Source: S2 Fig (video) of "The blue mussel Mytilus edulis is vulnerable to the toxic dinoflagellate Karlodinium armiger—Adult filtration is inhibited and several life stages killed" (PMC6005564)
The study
The authors grow the toxic, mixotrophic dinoflagellate Karlodinium armiger (strain K-0668) in the laboratory and expose adults, embryos and trochophore larvae of the blue mussel, Mytilus edulis, to it, to test whether and how it affects each life stage.

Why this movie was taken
It is part of the direct visual observations of early life stages. Embryos sampled 0-4 h after fertilisation were put in a 24-well plate with a high concentration of K. armiger (4.3·10^4 cells per ml) and filmed through an inverted light microscope (Olympus CK40) with a Canon camera. There is no fluorescent marker; colours are those of transmitted light. A printed label in the first frame names a Mytilus edulis embryo (the large, dark, round object) and K. armiger cells (the many small ones). Single view in a round field; the magnification differs between the first and last frames, so the file may join several clips, possibly of different embryos. Frame interval, elapsed time and scale are not given.

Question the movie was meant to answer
How do K. armiger cells and mussel embryos behave when put together, and does either change over time?

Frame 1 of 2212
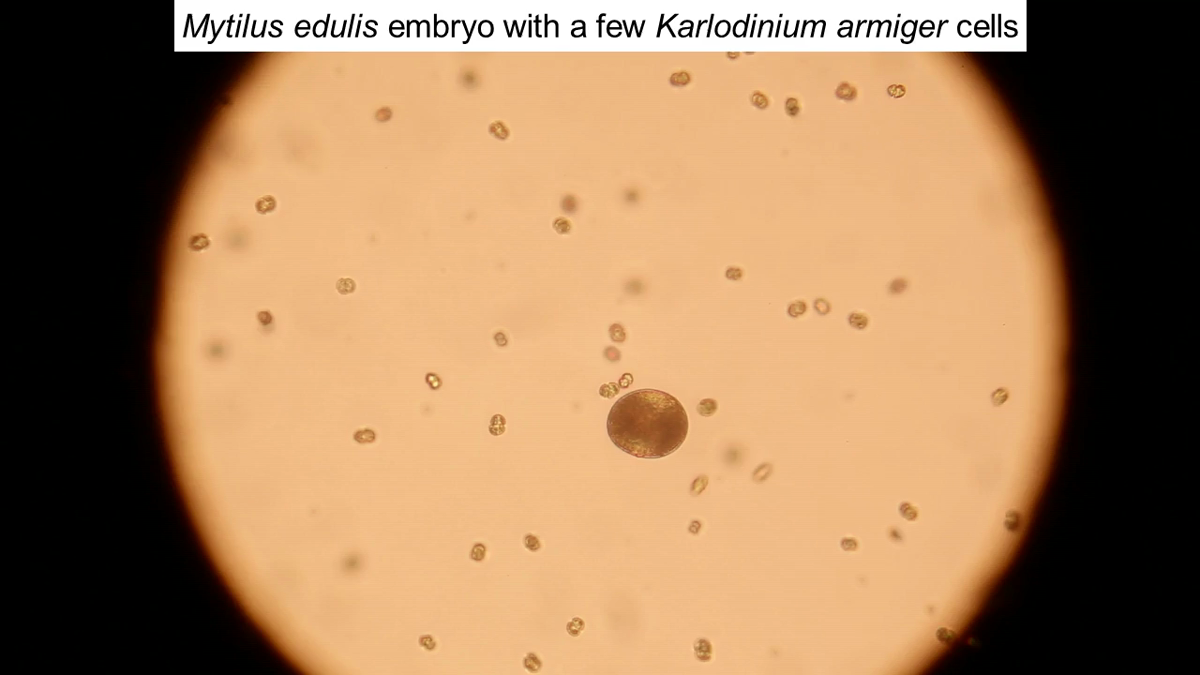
The system pairs a mussel embryo that cannot flee with a swimming microalga that can also eat. In its first hours a *Mytilus* embryo lives on maternal yolk and divides inside a thin envelope; until it grows cilia it cannot swim, and it has no shell. *Karlodinium armiger* is an unarmoured dinoflagellate driven by two flagella, one in the groove around its waist and one trailing. It photosynthesises but also ingests prey, and in other work it produces the toxin karmitoxin and gathers on prey, including animals much larger than itself. The experiment asks whether the cells treat the embryo as an obstacle or as food, and whether the embryo survives the contact.

At the start the embryo looks intact: its outline is smooth and slightly oval, and its contents are dense and dark, probably because yolk absorbs and scatters the light. No cleavage furrow shows, so it may be a single cell, although the opacity could hide early divisions. The *K. armiger* cells, many visibly two-lobed at the waist groove, are spread through the water at several depths. Two lie at or very near the embryo's surface and a third sits close by, too few to show attraction; a still frame cannot separate chance encounter from attachment.

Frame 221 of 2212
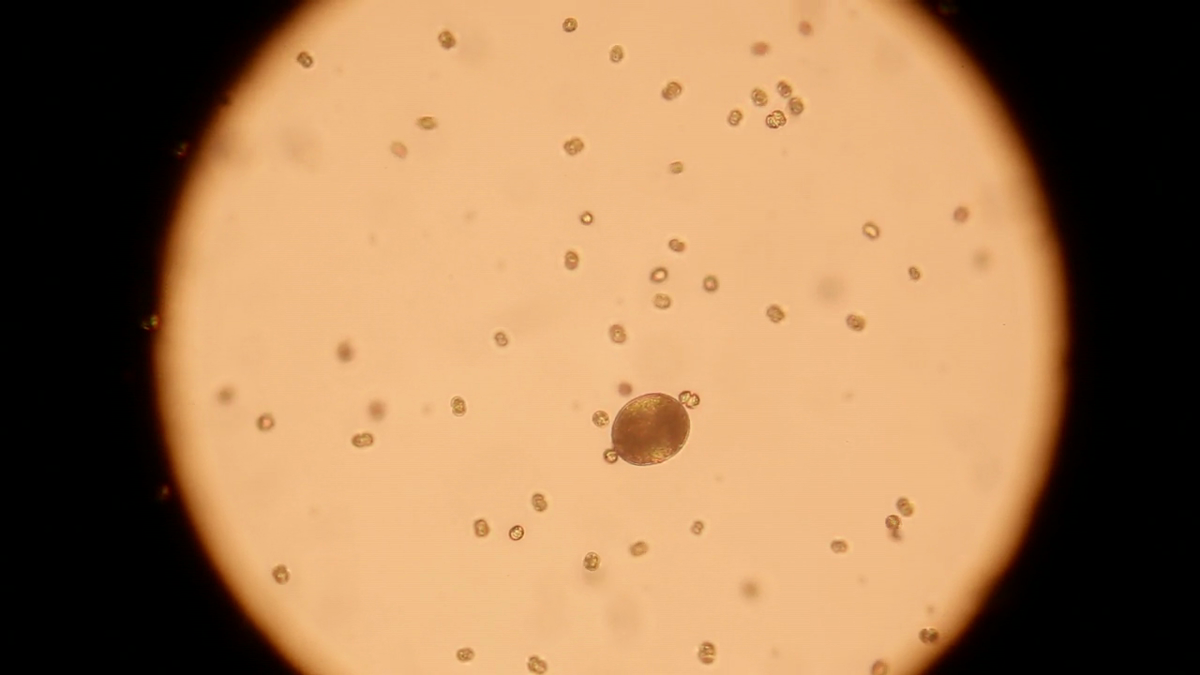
A few *K. armiger* cells now stay on the embryo rather than bouncing off, so chance collision alone explains this contact less well. Early on, one cell shifts around the surface and others settle on separate sides, making three contacts; the third disappears late, leaving two on roughly opposite sides. Most other cells remain scattered and several barely move, so there is no mass gathering yet.

After the first third of the interval, with three cells in place, the embryo turns slowly and steadily by about 30 degrees, stopping near the end. Its tilted long axis and both lasting contacts swing the same way while the embryo hardly travels, which suggests that the cells are held to it. Embryos this young usually lack working cilia, so the push probably comes from the cells' flagella, though a local water current could also turn it. A cell just off the surface circles the same way and keeps its gap, carried by the flow around the embryo or perhaps tethered.

The contacts could be feeding attempts, but no uptake is visible. The embryo's outline remains smooth, with no leakage or clear cleavage.

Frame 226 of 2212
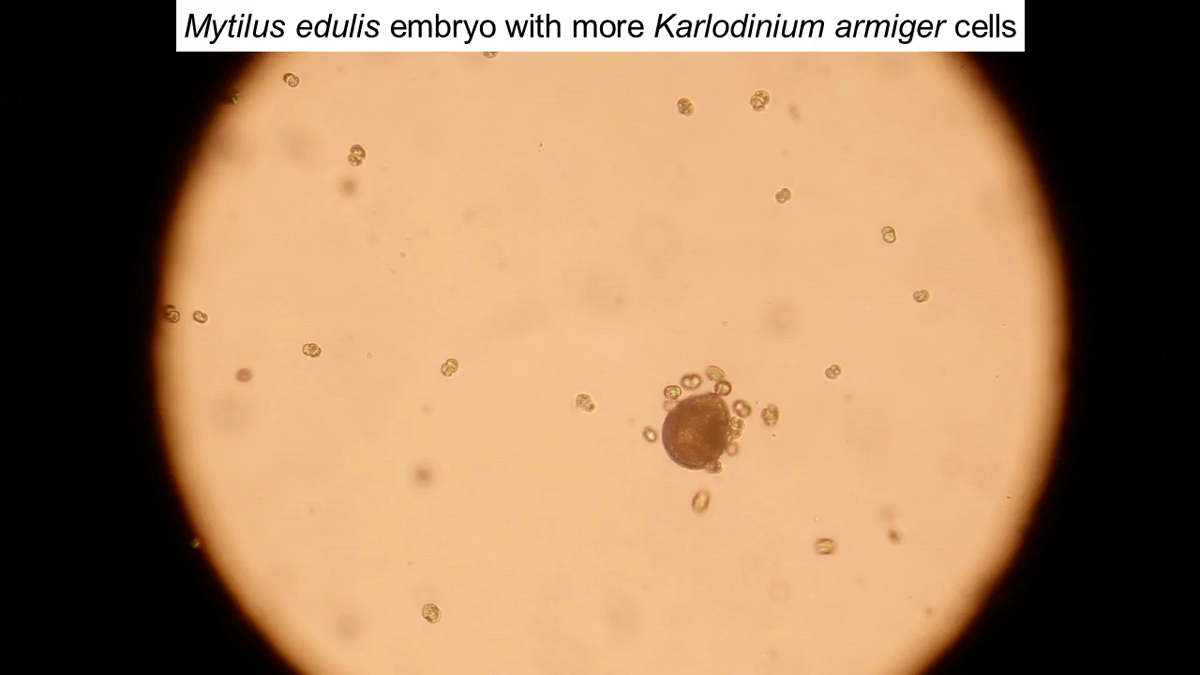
Here *K. armiger* is gathering around an embryo, well beyond the two or three contacts seen before. This is a new clip, possibly of a different embryo, so the jump is not a measured rate of recruitment. About ten cells lie against the embryo or within roughly a cell length or two of it, while the surrounding water holds fewer cells than before. Higher overall density therefore cannot explain the crowd. Probably the cells are attracted by substances leaking from the embryo, or stay once they have bumped into it; a still view cannot separate these.

The cells crowd mainly one half of the embryo, and there its outline is flattened and drawn to a blunt corner where a cell touches, whereas the opposite side stays round. Attached cells may be pulling on or damaging the surface, as feeding would require, but early cleavage or abnormal development could also distort it. No spilled contents or uptake is visible.

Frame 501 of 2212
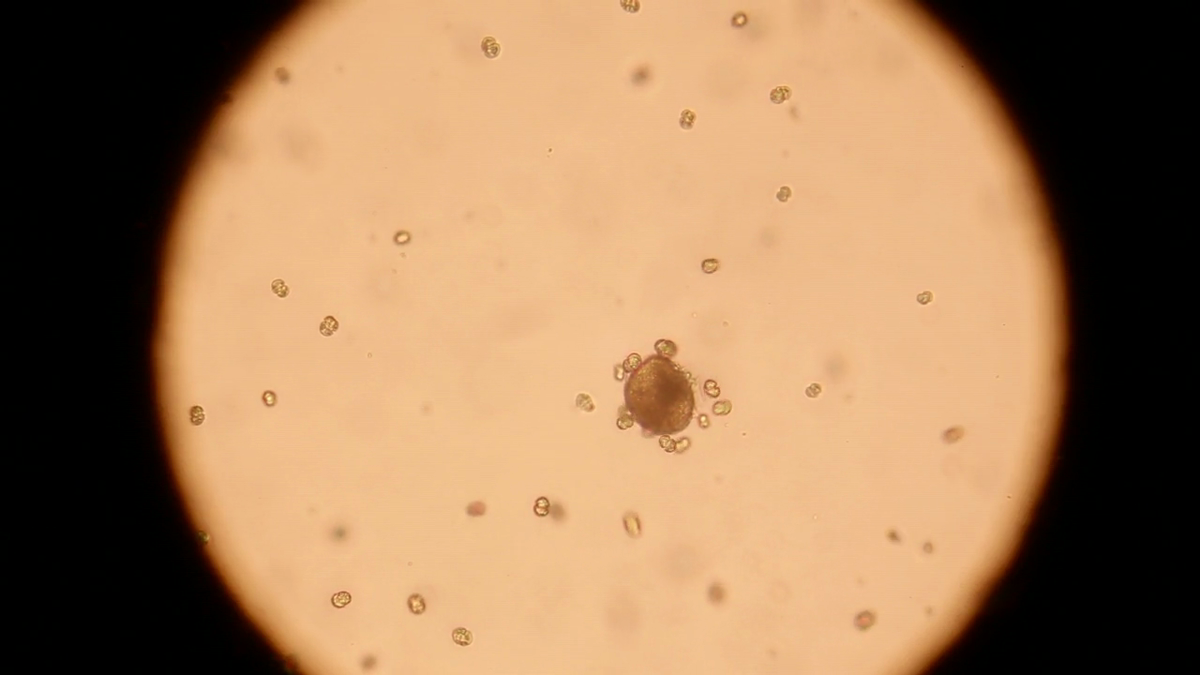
The *K. armiger* cells keep the embryo surrounded and now probably turn and tow it. The embryo barely shifts at first; from about mid-interval it turns by some 45 degrees, then travels about 0.7 of its own diameter and stops again near the end. Several free cells nearby stay in place, which argues against a bulk current. Flagellar pushing by attached cells is the likeliest cause, since embryos this young usually lack working cilia.

The crowd stays at about ten cells but spreads to most sides. One cell holds the blunt corner from start to finish, meeting it at a narrow point and moving with it, and a second keeps its place on the neighbouring flank through the later half. Around these fixed contacts other cells come and go, so a few attached cells sit within a balance of arrivals and departures. Some cells travel with the embryo across a small gap, perhaps on a tether. In other work this species feeds through a thin tube, the peduncle, but none is resolved here.

The corner becomes less distinct and the outline more oval, through turning or real deformation. A fringe of clear, bead-like material appears early on the flattened flank, thickens through the middle of the interval and later trails fine threads; it could be leaked embryo contents, torn envelope or debris from the algae. Neither uptake nor clear cleavage is visible.

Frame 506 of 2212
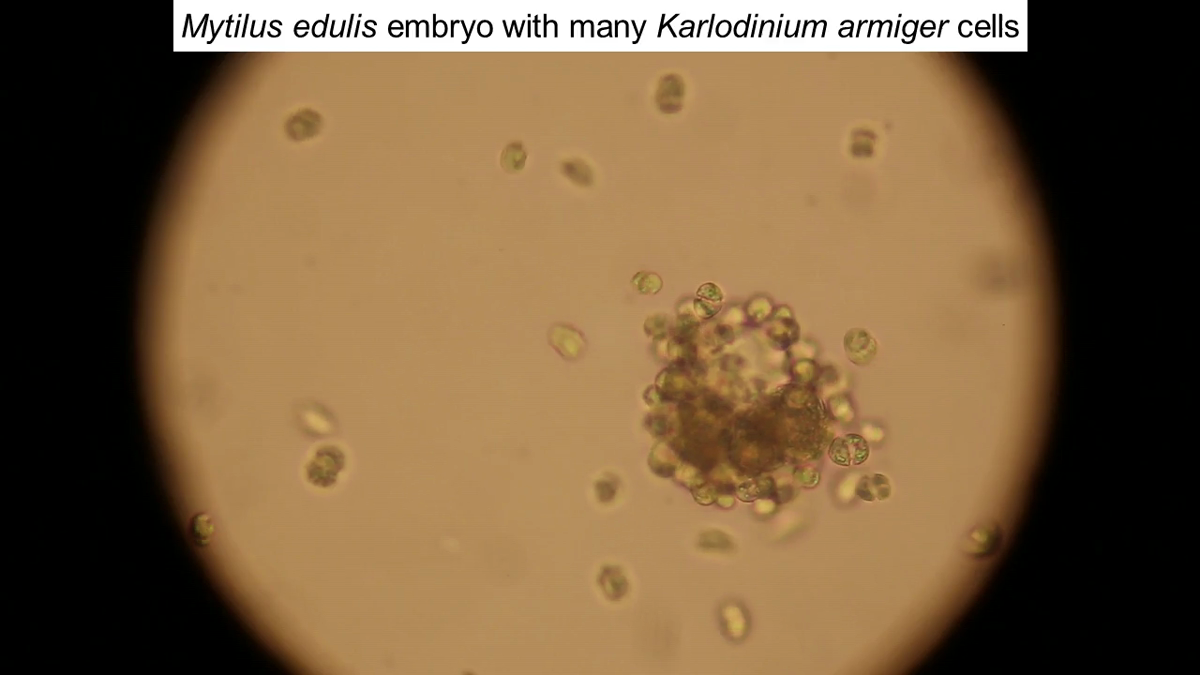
The *K. armiger* cells now coat an embryo that has apparently lost its intact form. This is another clip at higher magnification, possibly of a different embryo, so it shows a more advanced association but not how fast it developed. Roughly thirty cells pack around and over the embryo, against about ten before, while the surrounding water is sparsely populated. Such crowding fits attraction and retention, perhaps reinforced as a damaged embryo leaks substances that draw in more cells.

The dense, probably yolk-rich material fills only part of the cluster as an uneven, granular mass, and a pale region lies beside it, ringed by algae. Contents have probably been lost or displaced there, through toxin-induced lysis, feeding or both. Abnormal cleavage could also make the mass lumpy, and overlying algae obscure its boundary. No peduncle or transfer of material is resolved, so feeding remains likely but not shown.

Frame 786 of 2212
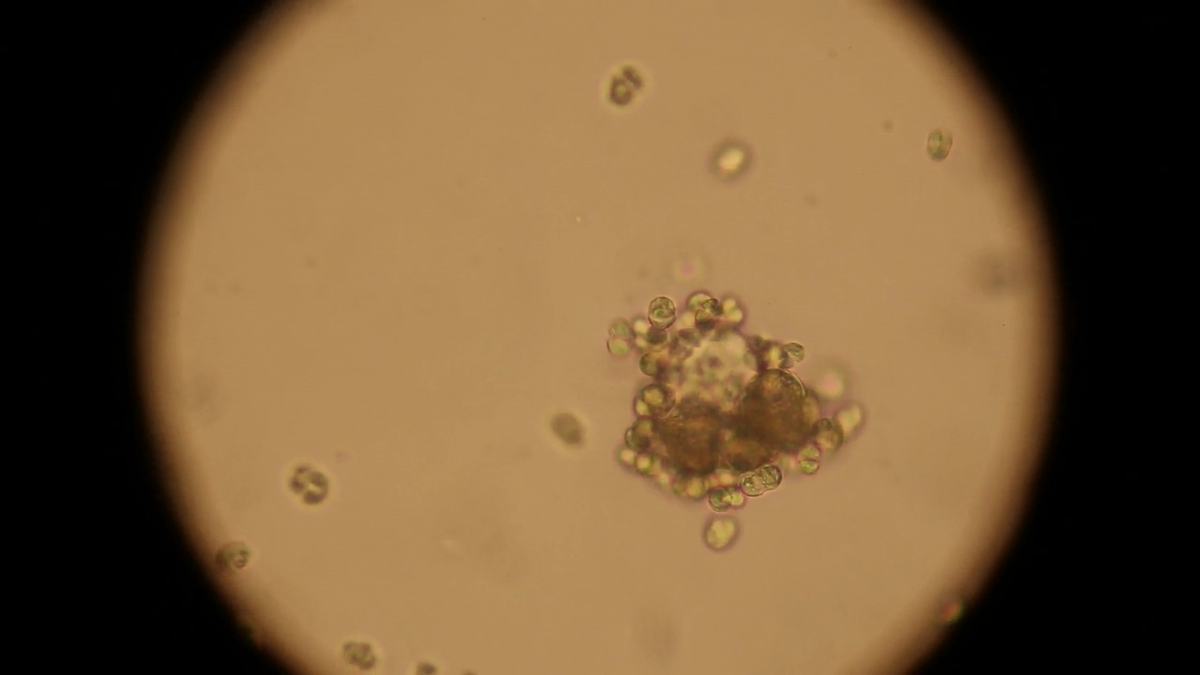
The *K. armiger* cells keep the embryo under a lasting but partly shifting cover. At least one two-lobed cell on the dense side, and probably another beside the pale region, hold their places throughout, while cells at the rim come and go. Numbers at the surface stay similar or fall slightly, so recruitment is roughly balanced by departures, and long-held contacts suggest attachment, perhaps for feeding.

Late on, the cluster shifts and turns slightly, and the long-held cell swings with it, probably driven by the algae's flagella.

With fewer algae overlying it, the dense material now shows two or three rounded lobes, one with a smooth, sharp edge. This revises the earlier reading: the embryo had probably begun cleavage, and some blastomeres may still be bounded by membrane rather than the whole mass being disrupted. The pale region could be a lysed or emptied blastomere. It neither clearly grows nor do the dense lobes measurably shrink, so the damage was mostly present already; active consumption is not shown.

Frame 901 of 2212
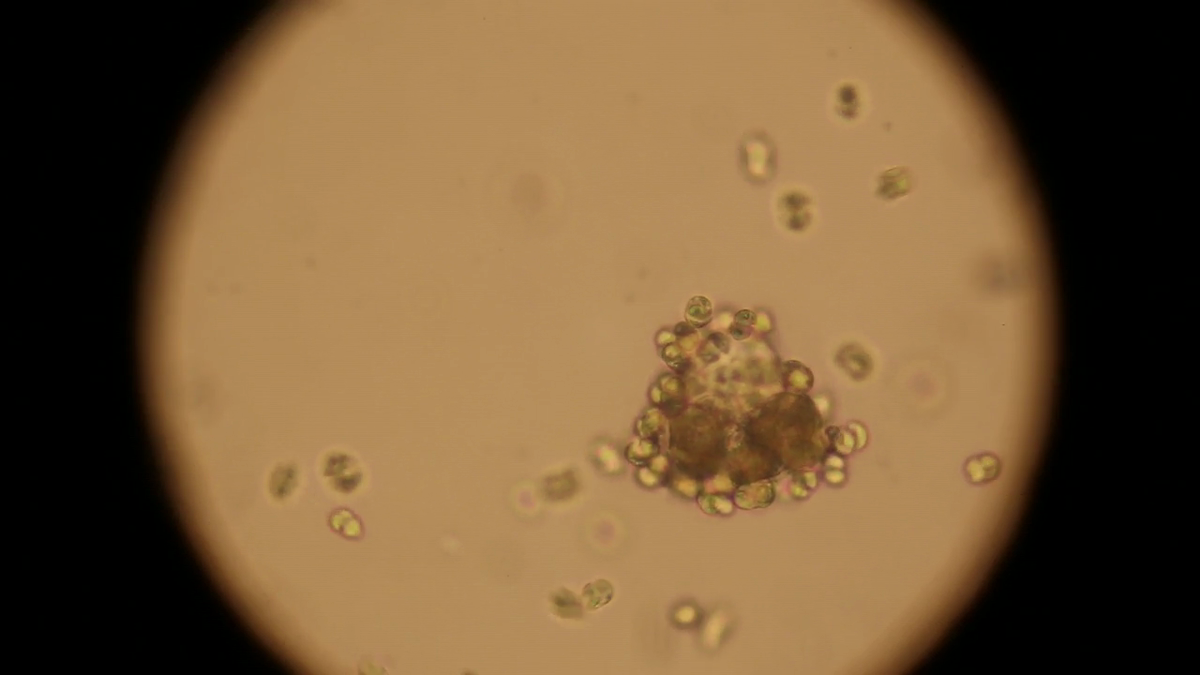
The *K. armiger* cells hold the embryo in a stable siege: a core stays in place while outer cells turn over. The rounded cell beyond the pale region and the two-lobed cell against the dense side keep their places throughout, whereas an outlying cell beside the pale region and a two-lobed one on its flank arrive or linger, then go. More free cells are nearby by the end, yet the cover does not thicken. Settling space may be limited, or few passing cells may be retained.

The cluster turns slightly, carrying lobes, pale region and long-held cells together, so these cells are probably attached and their flagella may supply the push.

As it turns, the dense lobes separate more clearly, with a smaller one between two larger ones, which strengthens the reading of surviving blastomeres. The pale region keeps a rounded edge and scattered granules, as expected of a swollen or lysed blastomere still inside a membrane. The lobes do not clearly shrink and no uptake is visible, so any feeding is too slow to show here.

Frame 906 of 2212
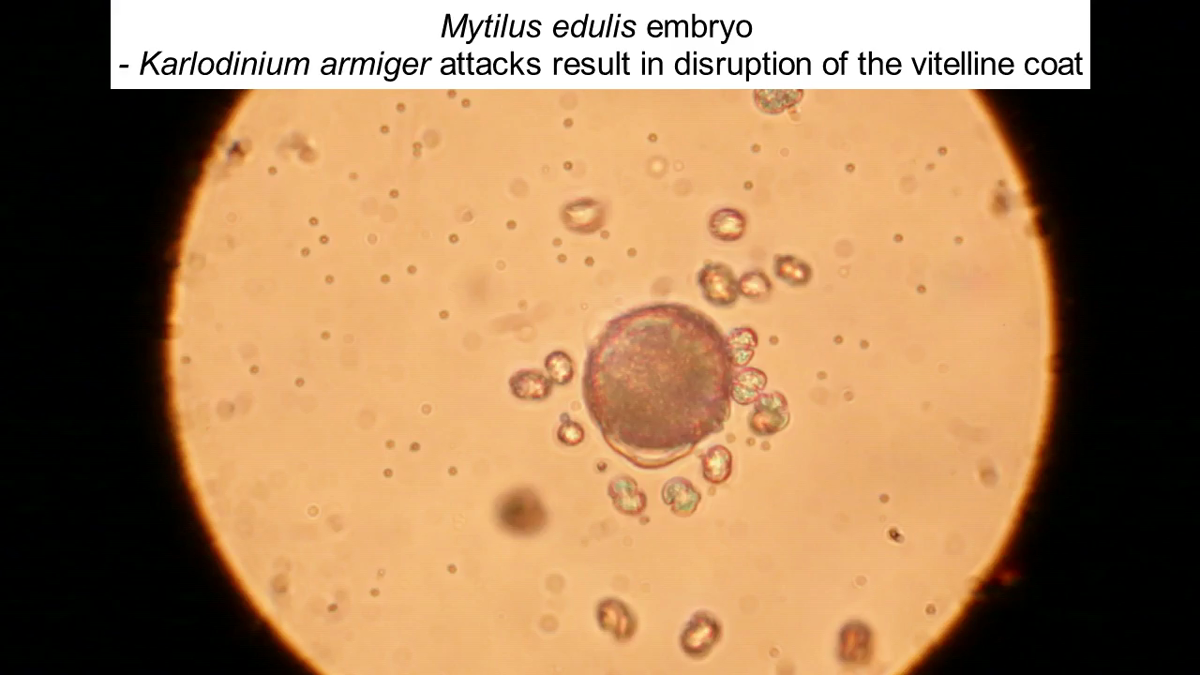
*Karlodinium armiger* now surrounds an embryo whose vitelline coat, the thin extracellular envelope around the egg, can be seen standing away from the cell. The printed label says that attacks disrupt this coat. This is a new clip, probably of another embryo, so its better condition is not recovery from the earlier damage.

The embryo's contents remain dense, rounded and without a clear furrow, but a pale crescent separates them from a thin outer line on one side. That line looks continuous there, so the coat seems lifted rather than visibly torn. Algal pulling or damage could have raised it, but swelling of the space beneath or uneven elevation after fertilisation could too. The roughened edge nearby, where algae sit close, may be early damage.

About ten *K. armiger* cells lie against or near the embryo, with two touching one flank. The many much smaller bodies in the water are probably surplus mussel sperm. Neither leakage nor uptake is visible. The label makes torn coat a more plausible source of the ragged material noted earlier.

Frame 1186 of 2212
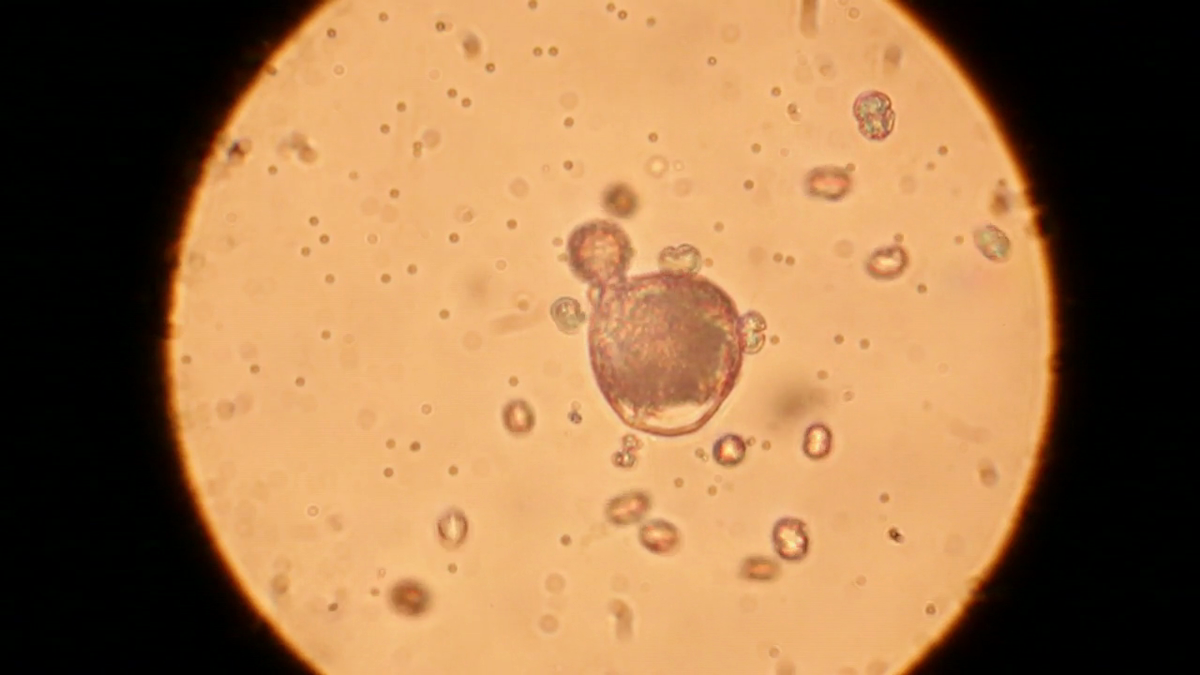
The embryo now herniates: part of its dense contents pushes out, most likely through a local break in the vitelline coat. Its outline holds for about the first third of the interval, then a slight corner becomes a narrow finger, a knob and finally a rounded bleb, about two-fifths of the embryo's width, on a thin neck. A tight neck is what a small hole in a stiff coat would produce, and the rounding suggests that membrane or cortex still encloses the material rather than letting it disperse. The pale crescent at the opposite pole persists and widens late, as expected if contents move toward the hole.

No *K. armiger* cell is visible touching the spot when the corner first appears. One or two had lingered just off the same flank, farther round, and others press on the corner only afterwards, so a pull at that point is not what starts it. Earlier damage, a cell above or below the plane of focus, or dissolved toxin could have weakened the coat: related karlotoxins form membrane pores (PMC10996815), and the resulting swelling could drive the extrusion. A polar lobe, a normal bulge in early mussel cleavage, is less likely, since it should stay inside the coat.

The crowd turns over without growing, with brief visits to the bulge, but one two-lobed cell stays on the far flank for the whole interval. The longest visible contact is therefore not where the embryo breaks. Feeding remains unresolved.

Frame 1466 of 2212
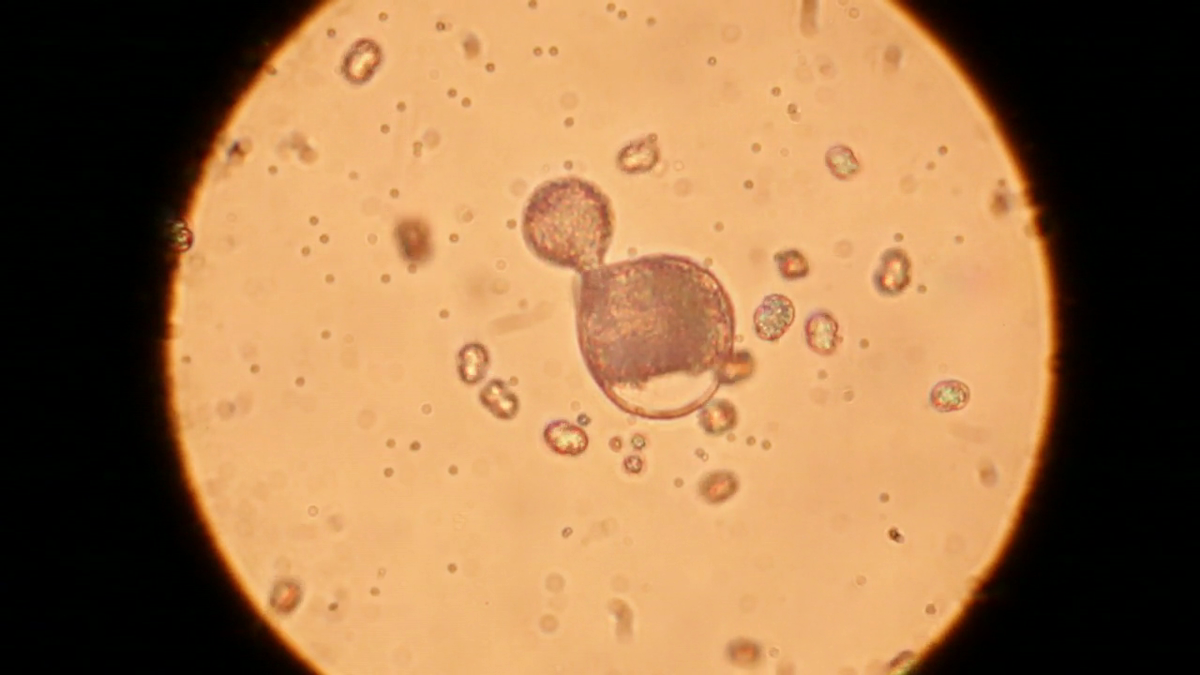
The embryo keeps squeezing its contents out through the presumed hole in its vitelline coat. The extruded bleb grows steadily from about two-fifths to about three-fifths of the embryo's width, roughly tripling in volume if it is spherical, while its neck stays narrow. At the opposite pole the dense material withdraws and the clear space deepens, so contents are shifting toward the hole. The coat keeps nearly the same size, which suggests that it is stiff and that fluid enters behind the retreating material. Osmotic swelling of that space or cortical contraction could supply the push. The bleb's smooth, round edge suggests it is still enclosed; no free spill is visible.

The *K. armiger* cells on the upper and side flanks leave, and growth continues when almost none touches the embryo. Once started, extrusion therefore needs no sustained pulling, although earlier attack or dissolved toxin may have caused it. The algae do not crowd the bleb, so neither strong attraction to it nor feeding on it is shown.

